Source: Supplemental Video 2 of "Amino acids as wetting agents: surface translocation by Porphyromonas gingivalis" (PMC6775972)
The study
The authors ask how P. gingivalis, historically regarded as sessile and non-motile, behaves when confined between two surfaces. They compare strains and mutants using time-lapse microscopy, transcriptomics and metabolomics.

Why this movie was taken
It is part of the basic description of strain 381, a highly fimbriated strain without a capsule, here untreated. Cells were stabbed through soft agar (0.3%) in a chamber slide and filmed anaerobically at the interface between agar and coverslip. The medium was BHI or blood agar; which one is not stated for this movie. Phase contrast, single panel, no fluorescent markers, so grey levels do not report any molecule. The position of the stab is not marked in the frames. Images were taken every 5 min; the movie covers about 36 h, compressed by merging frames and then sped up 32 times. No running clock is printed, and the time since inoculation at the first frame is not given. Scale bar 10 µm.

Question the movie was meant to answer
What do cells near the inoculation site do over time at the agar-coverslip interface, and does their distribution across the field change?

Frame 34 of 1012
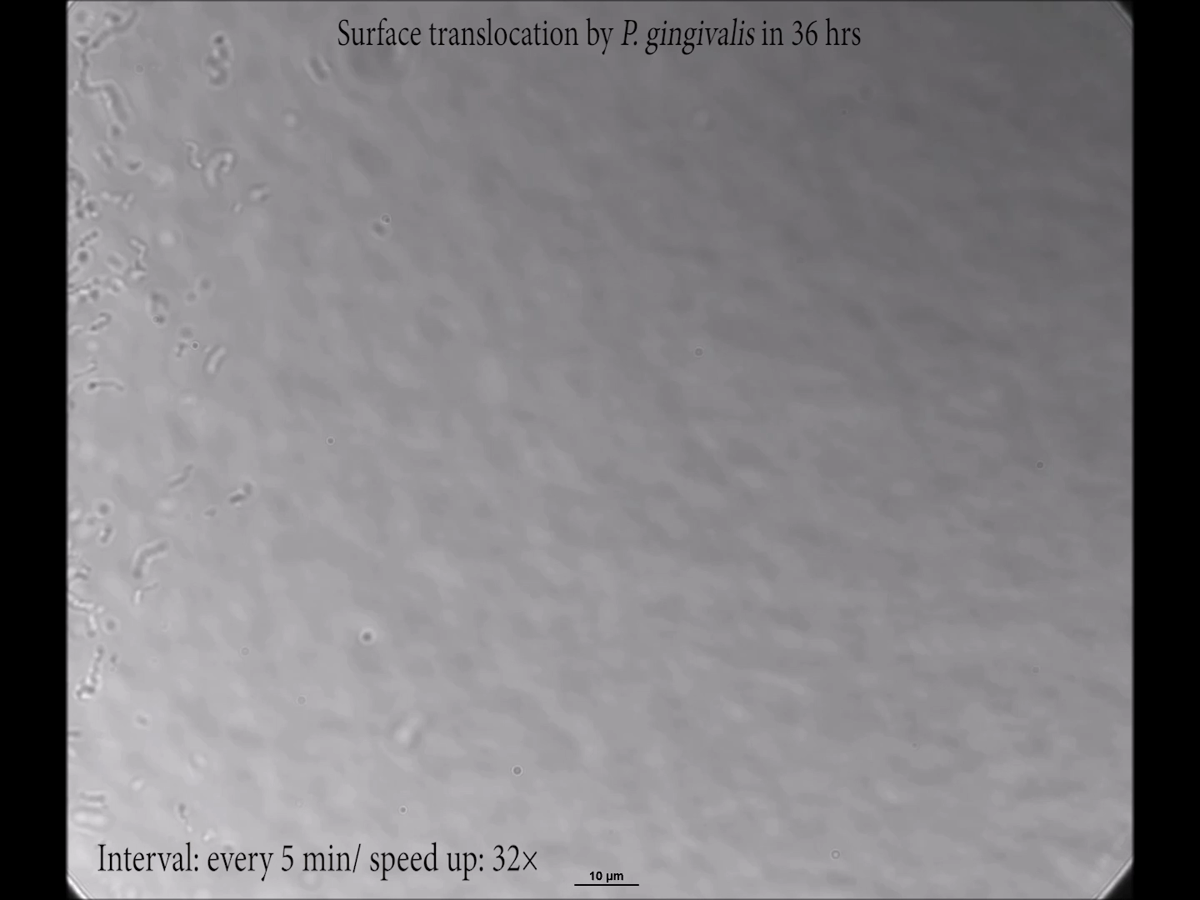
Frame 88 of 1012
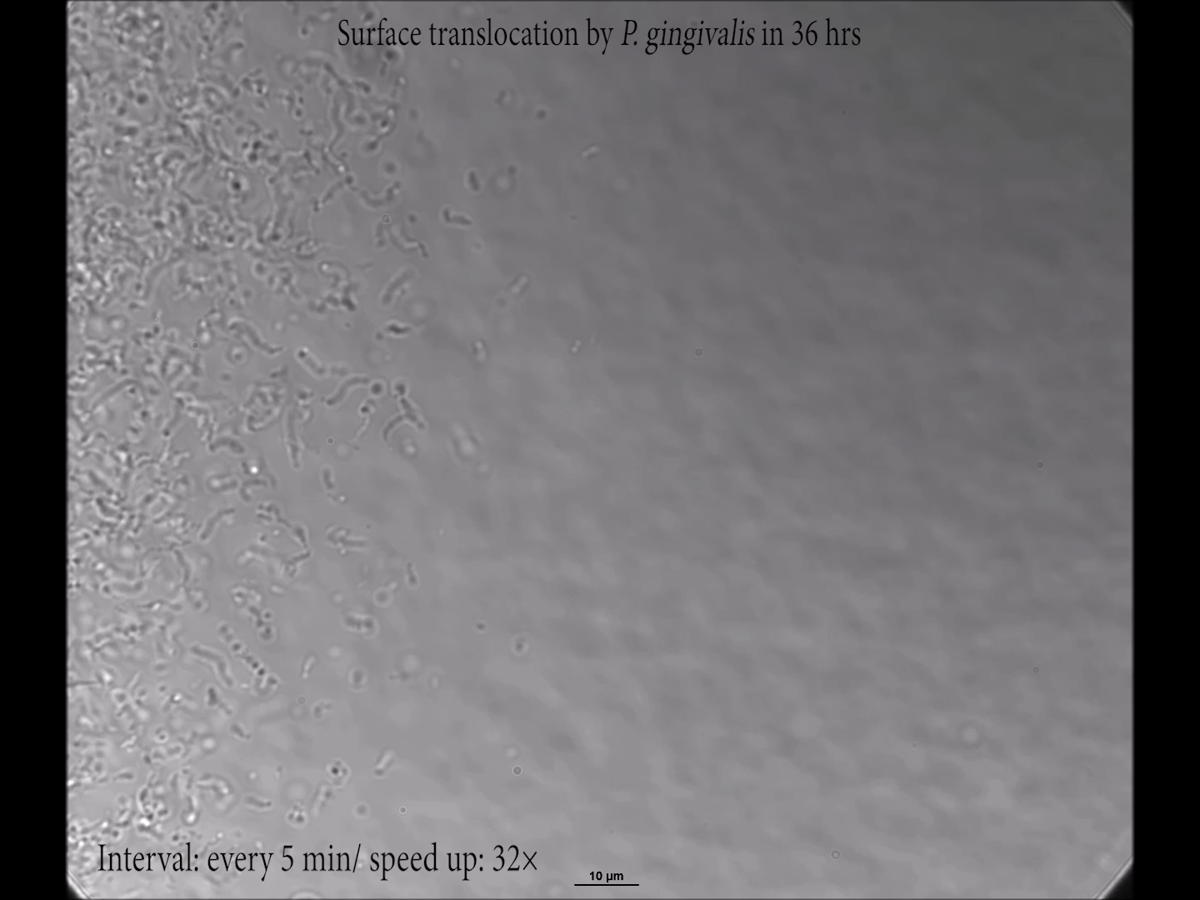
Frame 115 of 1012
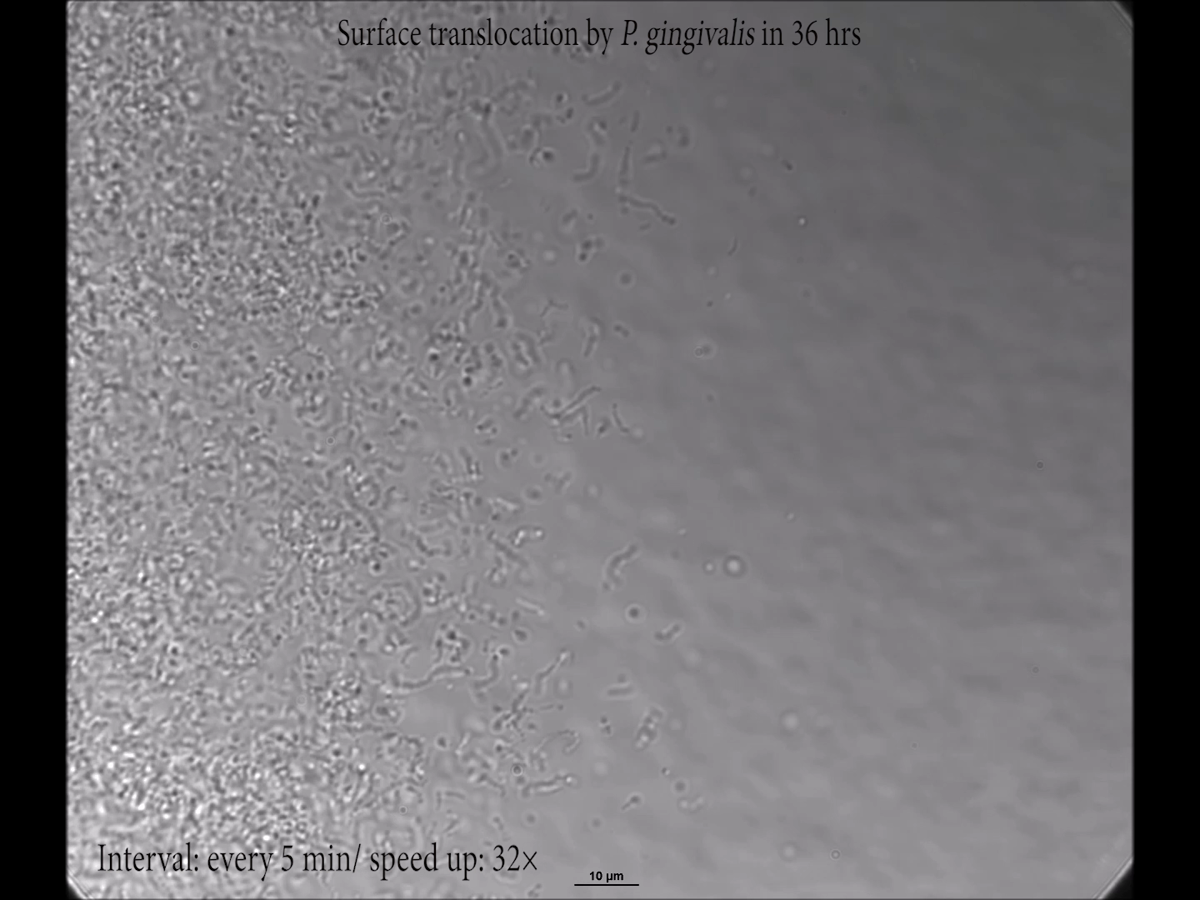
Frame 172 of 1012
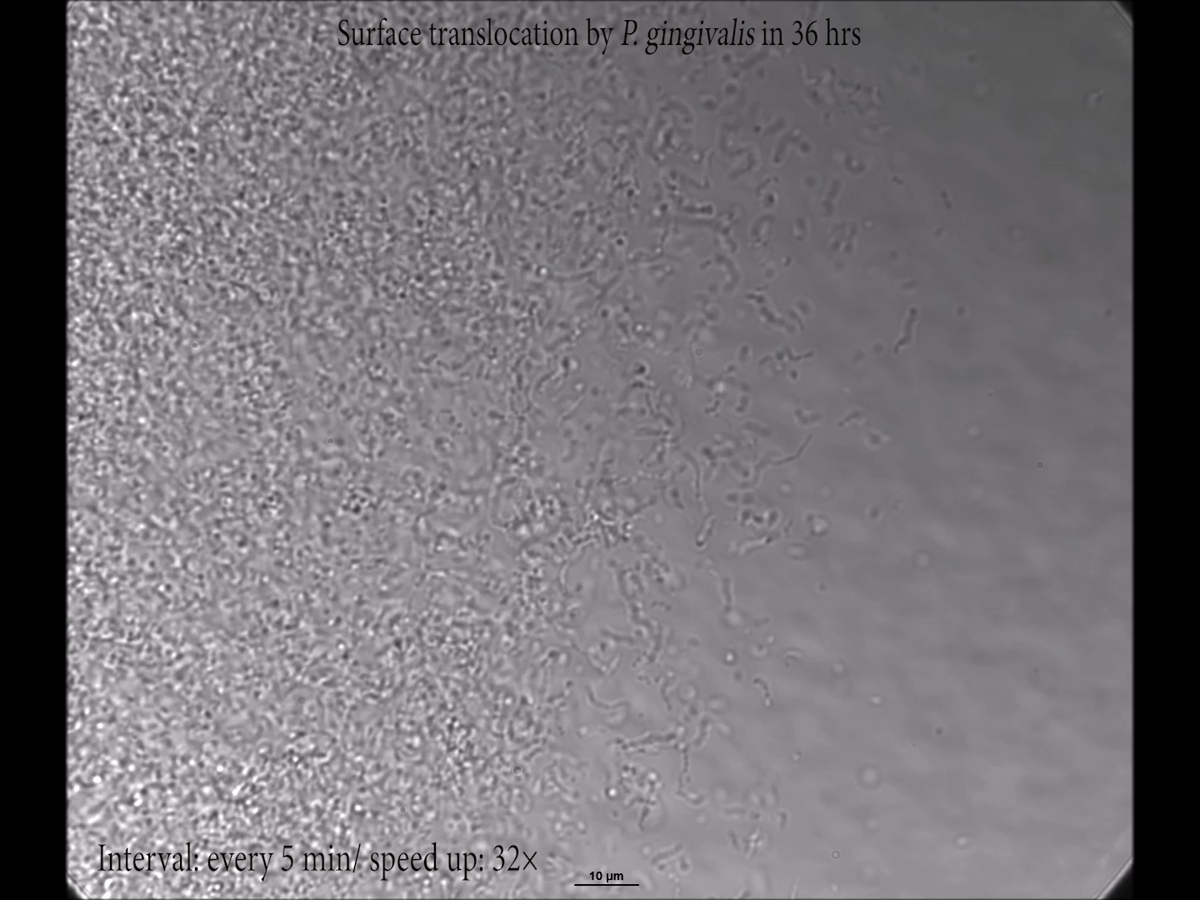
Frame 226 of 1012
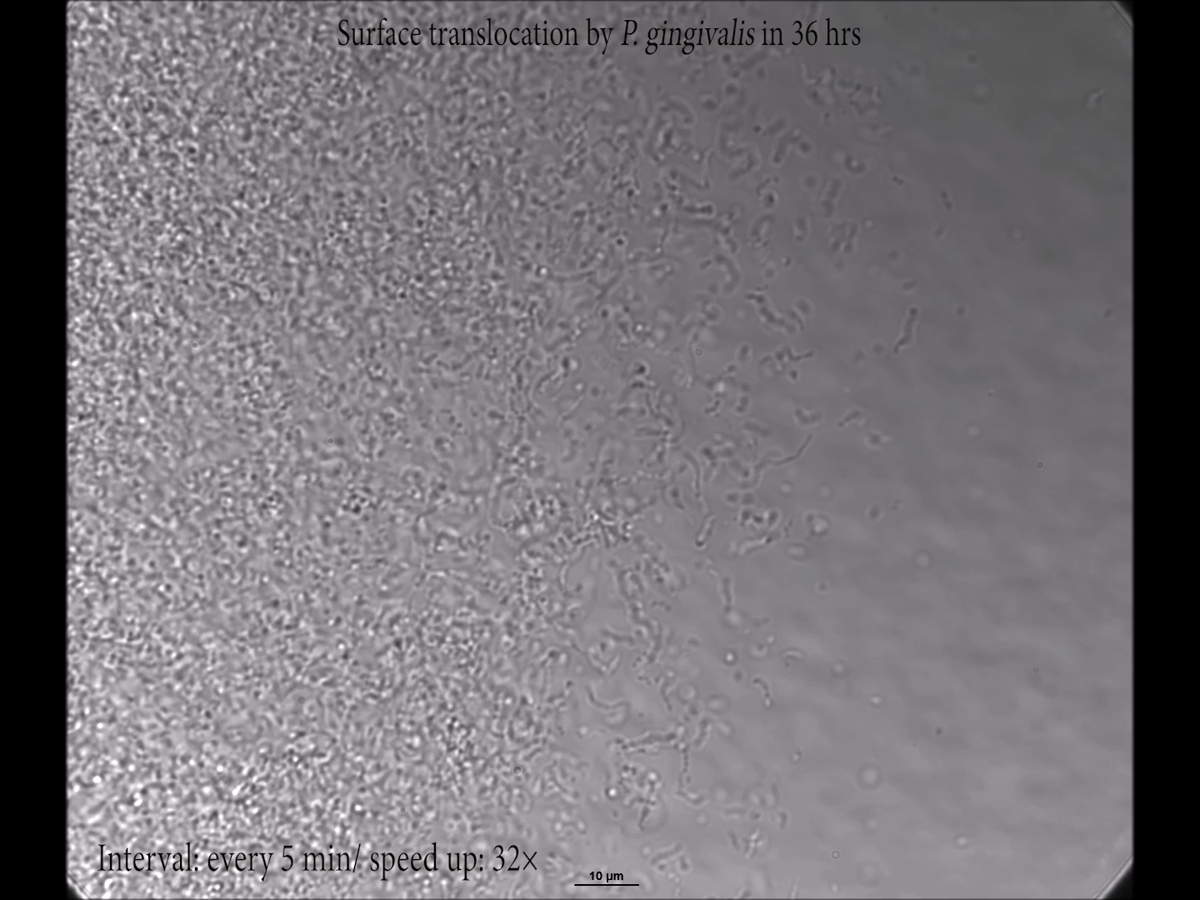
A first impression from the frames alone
Separate rods and chains run tens of micrometres ahead of the crowded mass, and the belt between them widens before it fills. Seen: the loose edge goes from about 30 µm at the start to about 55, 80 and 115 µm in successive real images, while the crowded zone reaches only about 70 µm by frame 172. Leading cells stay separate, in mixed orientations, with open gaps. Known: a mass driven only by division normally stays contiguous, and P. gingivalis was regarded as non-motile and has no flagella. Inference: part of the population disperses independently of packing, by active translocation or intermittent outward fluid carriage. A front that leaves a dense, fimbriated population and is later overtaken by it suggests two modes, scouting and then consolidation.

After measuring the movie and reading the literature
Loose cells lead, but no widening belt seen
In one movie, separate cells and short chains of a gum bacterium lie tens of micrometres ahead of the crowded colony, but in the few real images available the sparse belt keeps about the same width as it advances, so there is no evidence of scouts that run ahead and are later caught up.

The test that would settle this, following individual leaders or free dead chains through the front, cannot be run on these files. What follows is one edge in one movie, with three usable images 100-120 min apart and a fourth whose edge is nearly out of the field.

P. gingivalis 381 spreading between soft agar and glass does have a loose edge. In the three images, 76 rods and chains (28, 23, 25) lie detached from the connected mass, up to 34-44 µm away, in mixed orientations and at several depths. The first half of the finding is right.

The second half is not borne out. The leading edge moves from 72 to 110 to 134 µm and the half-covered line from 40 to 74 to 108 µm. The belt from 80% cover to the edge is 48, 43, 41 µm, with errors of 4-6 µm. In 0 of 6 definitions of the crowded zone does the belt widen beyond error, and the tail stays at 10.5-12 µm. Changes of about 10 µm could be missed, and the time before image 59 cannot be judged. The belt is filled because the profile slides past; a slower mass catching up is not needed.

Dispersal independent of packing is supported: 32 of the 76 detached objects are more than 15 µm from any earlier cell, and occupied area beyond 80 µm rises 7, 406, 2589 µm² in two steps. That cells arrive from behind is inferred, since growth was not measured. The driver is untested. In Video 1, which shows a similar edge, 61 tracks of detached objects make near-random steps; on the paper's 260 s clock D is 0.4-0.5 µm²/s, near my thermal estimate, but 1-3 on faster clocks, and a small drift is not excluded. The controls do not decide it: beads are trapped, antibiotic-treated colonies keep a compact edge, and the fimC fringe is nearly static. None is a free dead chain.

Against a simple account: a plain growth-plus-diffusion front should have a tail of at least 34 µm, the measured one is 12 µm, and Video 1's is 17.5-21 µm. Restraint by undigested gel or pushing from behind would fit, as inference only.

The source paper already reports dispersal, wriggling chains in the hydrated zone and outward spreading, and draws loose cells ahead of the mass; a follow-up repeats the sequence. Constant-shape fronts are known elsewhere. What remains new is a modest measurement. Supplemental Figs 2-5 were read by legend only.

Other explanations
1. Two modes, scouting then consolidation: predicts a widening then closing belt; 0 of 6 definitions widen. With three uncut images and errors up to 11 µm it is not excluded. About 12%.

2. Active wriggling (the authors' view): for - Video 1 cells lose their pattern within 60 video frames (correlation 0.15), while fimC fringe and mfa5 cells hold theirs (0.99, 1.00). Against - steps look random and of roughly thermal size on the 260 s clock; on the faster clocks D is 1-3 µm²/s, above my thermal estimate, which would favour activity or flow. Undecided, about 45% as a contributor.

3. Passive diffusion in a liquid film: rate sufficient if the 260 s clock holds; about 45% as main short-time mover. No free dead chain was filmed.

4. Outward fluid carriage: the front needs only 0.26-0.31 µm/min, below what the Video 1 drift errors can exclude. About 30% as a contributor.

5. Division-only contiguous packing: contradicted for the 76 detached objects by their gaps and by arrival rates. Below 5% for the belt; may drive the dense mass.

6. Stage drift, focus, repeated frames: repeats are real and reduce the sample; drift limited to about 0.6 µm with the optical caveat; focus could add some leaders.
Rivals 2-4 can act together, so their figures do not sum to one.

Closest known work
Nearest: PMC6775972 (source; opened): same strain, dispersal and chains ahead of the mass. Left as new: only the measurement that the belt does not detectably widen and that its tail is short.

PMC7847538 (opened in passages): same strain and chamber; hydration, pseudofilaments, outward spreading; ppad mutant has a smaller hydration zone and long chains. Measures outermost migration; no belt profile in the passages read.

PMC4928896 (Myxococcus; opened in passages): constant-shape travelling front from growth plus random movement; differs in organism, pili, and a sharp edge without single cells ahead.

Abstracts only, not opened: PMC9505793 (cortisol and P. gingivalis translocation), PMC12568390 (mycobacterial hydraulic sliding), PMC11550295 (front theory).

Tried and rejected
Belt widening with six definitions and strip bootstrap: not found. Following single leaders between images: no persistence, sensitive only above about 30-50% retention. Stage drift: not found. First Video 1 tracking was dominated by one confined spot and duplicated frames, with a mean-squared displacement that levelled off at about 1.4-1.9 µm²; redone on distinct frames without that spot. Plain Fisher wave: tail far too steep. Video 1's 5%-cover edge of 103 µm lies at the crop edge and was discarded. Two script failures lost later sections, rerun; the late-ridge persistence control was not rerun.

